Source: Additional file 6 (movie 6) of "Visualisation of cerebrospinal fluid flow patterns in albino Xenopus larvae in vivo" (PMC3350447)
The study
The authors inject polystyrene beads into the brain ventricles of living, anaesthetised albino Xenopus laevis embryos and larvae, whose skin and brain are translucent, and film the beads to study how cerebrospinal fluid (CSF) moves during development.

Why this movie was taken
It is part of the basic description of CSF movement in stage 47-49 larvae. It shows the dorsal region of the cerebral aqueduct, the passage joining the third and fourth ventricles, in one untreated stage 48 larva; a companion movie covers the ventral region. Single transmitted-light view from the dorsal side, no fluorescence; the small dark specks are presumably the beads, which serve as tracers of the fluid. BSA-coated beads (mainly 3.1 µm white or 5.8 µm blue; which was used here is not stated) were injected into the fourth ventricle. Anterior is probably at the top, but this is not stated for this movie. No clock or scale bar is visible; frame interval and playback speed are not given.

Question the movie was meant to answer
Do beads in the dorsal region of the cerebral aqueduct move in a consistent way, and if so, in which direction?

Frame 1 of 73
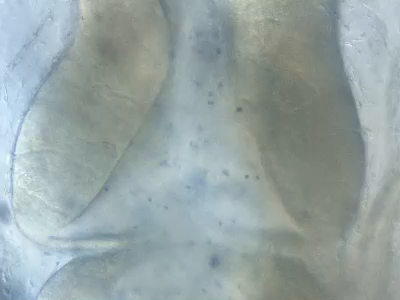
The cerebral aqueduct of this stage 48 tadpole is a fluid-filled space between the two thick lobes of the midbrain, probably the optic tectum. It is narrow between the lobes and widens into a triangle where they diverge, ending at a transverse fold that is probably the midbrain-hindbrain boundary. If the narrow end is anterior, the third ventricle lies beyond it and the fourth ventricle lies past the fold.

Ependymal cells line such ventricles. In other Xenopus tadpoles their beating cilia drive directed flow, and removing the heart at stage 46 changed neither its direction nor its speed [PMC7731788]; heartbeat and body movement push cerebrospinal fluid (CSF) more strongly in adult vertebrates, and secretion adds slow bulk flow. Neither cilia nor ependymal cells are resolved here, so the beads must report what the fluid does. The test is whether dorsal beads share one heading, as steady flow predicts, or oscillate or wander.

CSF already holds tracer along this passage: small dark specks, presumably beads, are scattered through the narrow channel and the wider chamber, some sharp and others blurred at other depths. Having been injected into the fourth ventricle, they must have entered the aqueduct, though injection pressure could have pushed them in. A few beside the tectal walls may be drifting or stuck; one frame cannot give direction.

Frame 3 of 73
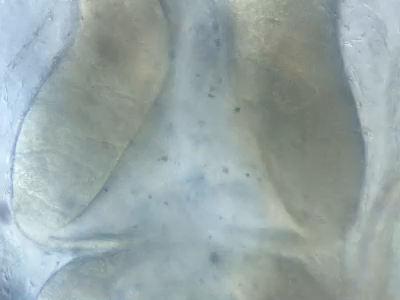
CSF in the dorsal aqueduct is moving as one body toward the narrow end, away from the transverse fold. If that end is anterior, the heading is rostral, toward the third ventricle. Nearly all the traceable beads share it, from those over the fold, through the wide chamber, to those between the tectal lobes, while the tectal walls and the fold stay still, so this is fluid motion and not tissue drift.

Beads in the narrow channel travel roughly twice as far as those in the lateral chamber. Fluid squeezed through a smaller cross-section would do this, though beads at different depths or distances from the wall may also differ in speed. The bead against one tectal wall barely moves and is probably stuck or in slow fluid there, and one beside the opposite wall slips only slightly toward the midline.

A shared heading fits cilia-driven flow, but so would one stroke of a heartbeat-driven oscillation; only a later reversal, or its absence, can separate them.

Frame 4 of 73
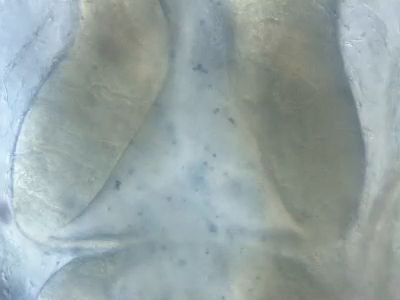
CSF flow cannot be followed across this one step. The bead pattern in the chamber, in the channel and over the transverse fold is almost entirely replaced, and the large dark bead or clump near the midline behind the fold has no sure partner afterwards. The tectal walls and fold hold their positions, so the tissue is unchanged and only the fluid's load of tracer is different. Such a complete replacement in one step, after two small ones, means either that a long time has passed, probably through a gap or cut in the recording, or that the fluid moved much faster than before.

The heading toward the narrow end seen up to frame 3 is therefore neither confirmed nor contradicted here. Beads are still spread from behind the fold to between the tectal lobes, so tracer has not drained from the passage.

The bead I called probably stuck beside one tectal wall is gone. It was either loose in slow near-wall fluid or released during the unseen time. The case for steady rather than pulsed flow has to wait for beads that can be followed from step to step.

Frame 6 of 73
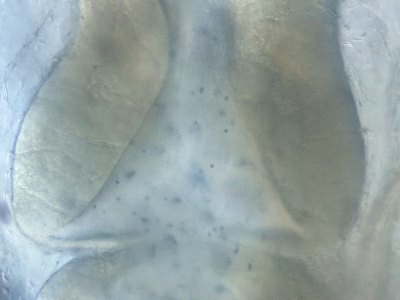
CSF is moving toward the narrow end of the aqueduct in the last step of this interval. Sharp beads between the tectal lobes and in the midline of the chamber creep forward together by a small, equal amount, while those in the lateral chamber, near one tectal wall, hardly move. That gradient supports the earlier reading of faster fluid in the channel and slow fluid at the sides.

The first step was different: the bead pattern was again replaced, as between frames 3 and 4, with clearly more sharp specks now lying in the chamber and around the transverse fold. The tectal walls and fold stayed put, so tracer rather than tissue moved. More tracer has probably arrived from the presumed fourth-ventricle side, though beads rising into focus could add to the count.

A gap in the recording explains the two replacements better than a pulse: the companion ventral movie loses its bead pattern at the same two steps, which two separate recordings of fluid would not be expected to do. Because no bead can be matched across those steps, what the fluid did during them, including a reversal, is unknown.

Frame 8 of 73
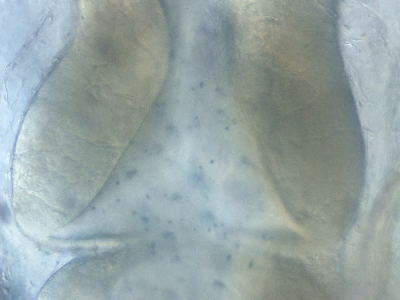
CSF along the midline is still creeping toward the narrow end of the aqueduct, now in small, similar steps with no pause or reversal. Sharp beads between the tectal lobes and in the middle of the chamber advance together, as does the cluster just ahead of the transverse fold. The bead pair behind the fold advances more slowly.

Fluid beside one tectal wall behaves differently: three beads in that lateral corner slip slightly back toward the fold, one of them along the wall. The shift is tiny but continues across both steps while the tectal edge holds still, so it may be a weak return current. Fluid entering a widened chamber can recirculate at its sides, and local cilia could also drive it. A heartbeat stroke alone would be expected to carry the whole fluid column one way.

These even steps make the earlier jump look more like a timing gap or cut than a pulse, though two intervals cannot settle it. My earlier single heading for nearly all beads now fits the midline better than the lateral margin.

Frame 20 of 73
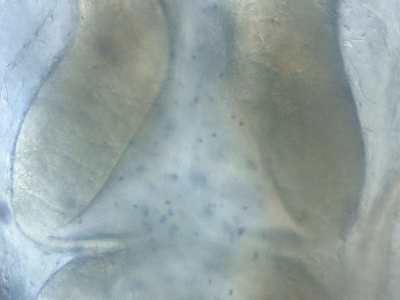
CSF along the midline is still carrying beads toward the narrow end, with no backstroke in any of the steps between frames. Midline beads advance by almost the same amount at every step, and those between the tectal lobes go about a third farther than those in mid-chamber. A bead from behind the transverse fold has crossed into the chamber. This continuing supply and even pace favour sustained flow, probably driven by cilia, although motion faster than the frame interval could still be hidden.

Fluid beside both tectal walls does something else. In the lateral corner of the chamber, the bead at the wall keeps travelling back toward the fold, at about three-quarters of the midline speed, and its neighbour slips back and stalls; higher along the same wall, another bead creeps forward and inward. The wall layer seems to split there, part joining the stream and part returning.

Beside the opposite wall, where the chamber narrows into the channel, a bead veers outward, stalls and starts back toward the fold. Fluid turning away from the stream at a wall is the expected start of an eddy, though a change of depth could also carry a bead into different flow.

Funnelling can explain the faster channel, but not the backward and outward motion at the walls.

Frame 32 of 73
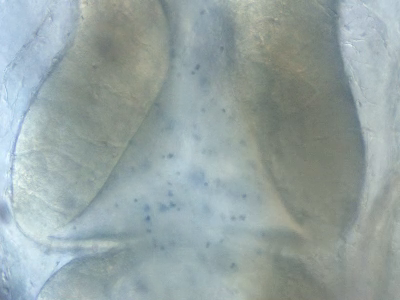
CSF in the dorsal aqueduct is still flowing toward the narrow end along the midline, and a return current runs beside one tectal wall. The bead that earlier veered outward, stalled and turned now travels along that wall toward the transverse fold. At first it is about as fast as the midline stream going the other way; then it decelerates and begins to drift inward. Beads nearer the midline at the same level advance throughout. Opposed motion in one chamber is hard to explain by a heartbeat stroke or bulk secretion alone. It fits recirculation driven by cilia, though the wall bead may lie at a different depth.

Forward speed is also uneven. Beads between the tectal lobes, and some from behind the fold, travel several times farther than the cluster off the midline in the chamber, and one beside the fold hardly moves. The flow is a fast central stream that quickens again where the passage narrows, with slow or backward-moving margins. The tectal walls and fold stay put, and midline beads show no visible backstroke.

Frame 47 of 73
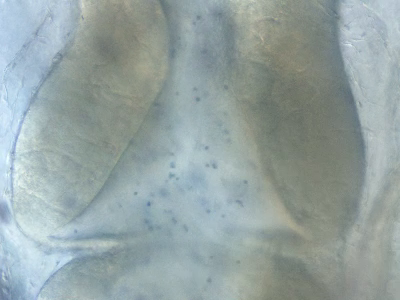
CSF in the dorsal aqueduct keeps flowing toward the narrow end, as a fast central stream that slows toward both tectal walls. Midline beads advance with no visible backstroke. The one doubled step, between frames 38 and 39, is shared by all the fast beads and probably marks a skipped frame rather than a surge. Beads off the midline on either side cover roughly a third to a half of the midline distance.

The bead that had run back along one tectal wall now crosses inward toward the midline, and by the end of the interval it has begun to move toward the narrow end again. It is therefore travelling round an eddy that sits between the wall and the stream where the chamber narrows. The stream itself, dragging on the fluid beside it, could turn such an eddy, or cilia on the wall could beat the other way; neither is resolved here. In the opposite lateral corner, the slow beads are nearly stagnant, with at most a slight drift inward.

Midline beads in the channel still go faster than those in mid-chamber, so the passage's width affects speed, as expected when the same volume passes a smaller opening. Beads replacing those that left show that tracer still arrives from behind the fold.

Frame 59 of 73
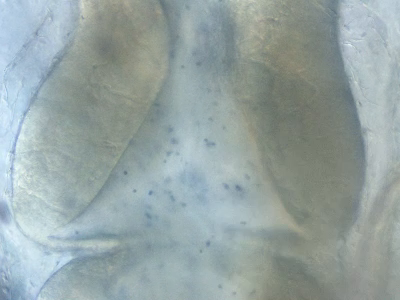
CSF in the dorsal aqueduct is still flowing steadily toward the narrow end, and the moving beads take even steps with no visible backstroke. Beads between the tectal lobes travel about a third or more faster than those in mid-chamber, and beads farther to either side cover only about a third to a half of the midline distance. Fluid therefore slows in the wide chamber and speeds up again in the channel, so narrowing contributes to the profile, although bead depth may add to the spread.

The bead in the eddy beside one tectal wall has now moved forward along the edge of the stream to near where it was at frame 8, completing most of a loop. The loop is only about a quarter as wide as the passage there, so it is a local eddy and not a return of the whole stream. A second bead is probably veering outward toward the same wall, as the first did.

The margin beside the opposite wall is almost stagnant: a corner bead and two beads farther along hold nearly still. Steady one-way transport in the middle with trapped, slowly turning fluid at the side fits best. Unseen ependymal cilia probably drive it, although any steady push through this shape could produce a similar central profile.

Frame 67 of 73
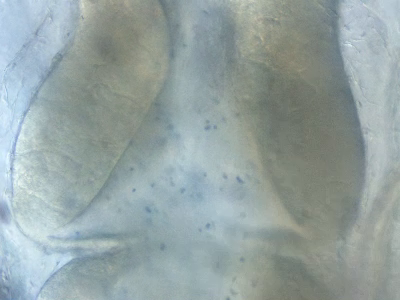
CSF in the dorsal aqueduct is still flowing toward the narrow end, fastest along the midline. Over this stretch, the beads that were at the transverse fold have entered the chamber, and a tight trio near the entrance to the channel has moved forward nearly as far. The fastest beads between the tectal lobes went farther still, so the stream quickens where the passage is narrowest. The trio also opens apart as it advances, as slightly unequal fluid speeds would cause. Beads off the midline on both sides covered roughly a third to half of the central distance.

Return flow is visible at both walls. Beside one tectal wall, a faint bead appears and moves along the wall back toward the fold, while another, higher up and farther from the wall, edges inward and forward; near-wall fluid again splits in two there. Beside the opposite wall, near the channel entrance, a second bead has gone outward, stalled and started back, following the path of the first. A repeat by a different bead makes a lasting eddy more likely than a stray depth change.

Fresh beads at and behind the fold show continuing transport. This sustained heading fits ciliary propulsion, but does not exclude bulk flow.

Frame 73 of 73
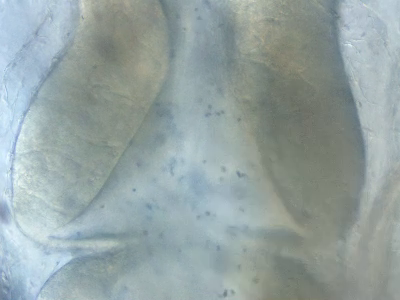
CSF in the dorsal aqueduct is still flowing toward the narrow end as the movie closes, with small, even forward steps and no visible backstroke. Along the midline, the bead pair just past the transverse fold, single beads in mid-chamber and the trio entering the channel advance by similar distances, and beads already between the tectal lobes go somewhat farther. Beads toward one tectal wall cover about half the midline distance; on the other side, one bead stays put while another edges inward and forward. Speed therefore depends on distance from the midline and also on the width of the passage, though bead depth may contribute.

The margins still carry fluid back. One bead grows sharper as it travels along a tectal wall toward the fold, at more than half the midline speed, and the bead that turned beside the opposite wall slips farther back. The return at the walls is local, but it lasts to the end.

The dorsal midline beads thus share one heading, which is rostral: the companion ventral movie, in a matching view, shows beads going toward the wide end, and that direction is described as posterior. Sustained ciliary propulsion is the likeliest explanation, but bulk flow and pulsation faster than the frame interval remain possible; stopping the cilia or the heart would help separate them.

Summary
The cerebral aqueduct of this stage 48 tadpole is a cerebrospinal fluid passage between the two midbrain lobes, probably the optic tectum. It widens in front of a transverse fold, probably the midbrain-hindbrain boundary. Beads trace the fluid because neither ependymal cells nor their cilia are resolved. Only frame numbers are available as times.

By frame 3, most traceable dorsal beads were moving from the fold toward the narrow end. The bead pattern was replaced twice, between frames 3 and 4 and between 4 and 5, probably at gaps in the recording, because the companion ventral movie breaks at the same two steps. From frame 5 to 73, midline beads kept the same heading at an almost constant speed, with new beads arriving from behind the fold; one doubled step, at frames 38-39, is probably a skipped frame. The stream slowed in the wide chamber and was roughly 40-50% faster in the channel. Off-midline beads moved about a third to half as far. Beside both tectal walls some beads moved back toward the fold, and one bead completed most of a loop between frames 5 and 61.

Cilia are the likeliest drive. In other Xenopus tadpoles, removing the heart did not change the flow, and disabling the cilia stopped it [PMC7731788]. Secretion or other bulk flow is not excluded by this movie.

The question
Yes: along the midline, dorsal beads move consistently from the transverse fold toward the narrow end of the aqueduct. That direction is rostral, from the fourth toward the third ventricle: in the companion ventral movie, with a matching view, most beads move the opposite way, toward the wide end, and that flow is described as posterior. The movie answers clearly for direction, but not for cause or true speed. Frames 1-3 first show the shared heading, and every step from frame 5 to 73 keeps it. Lateral beads are less consistent: some are slow or stalled, and some run back along the walls (frames 6-32 and 60-73). Frames 3-5 cannot be tracked, and backstrokes faster than the frame interval could have been missed.

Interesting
1. Eddies sit between the central stream and the tectal walls. Beside one wall, a bead veered outward, ran back about as fast as the midline stream, crossed inward and moved forward again; a second bead began the same path near the end. Beside the other wall, beads ran back toward the fold early and late in the movie. I am fairly sure of the paths, seen in projection, and unsure of the cause: drag from the stream or opposed cilia on the wall could turn the fluid. Such eddies could hold tracer, or signals, beside the tectum. Depth-resolved tracking and local cilia inhibition would test it.

2. The tissue at one tectal edge brightens and darkens about every seven frames. The change is strong on that side and almost absent over the other lobe, so it is not flicker of the whole image, and the companion movie shows it in the same place. The tectal edge itself does not visibly shift with it, and midline bead speed varies with it by no more than about 3%. Blood or a beating organ in the light path is a likely guess. If the rhythm is the heartbeat, the heart hardly modulates this stream. Filming the heart simultaneously would test that.

3. The dorsal stream and the opposite ventral stream probably form a two-way exchange between ventricles. Stage 49 Xenopus tropicalis shows rostral dorsal and caudal ventral flow in all its aqueducts [PMC7731788]. How much fluid passes through and how much only circulates is a guess here; tracking both depths at once in one larva would test it.

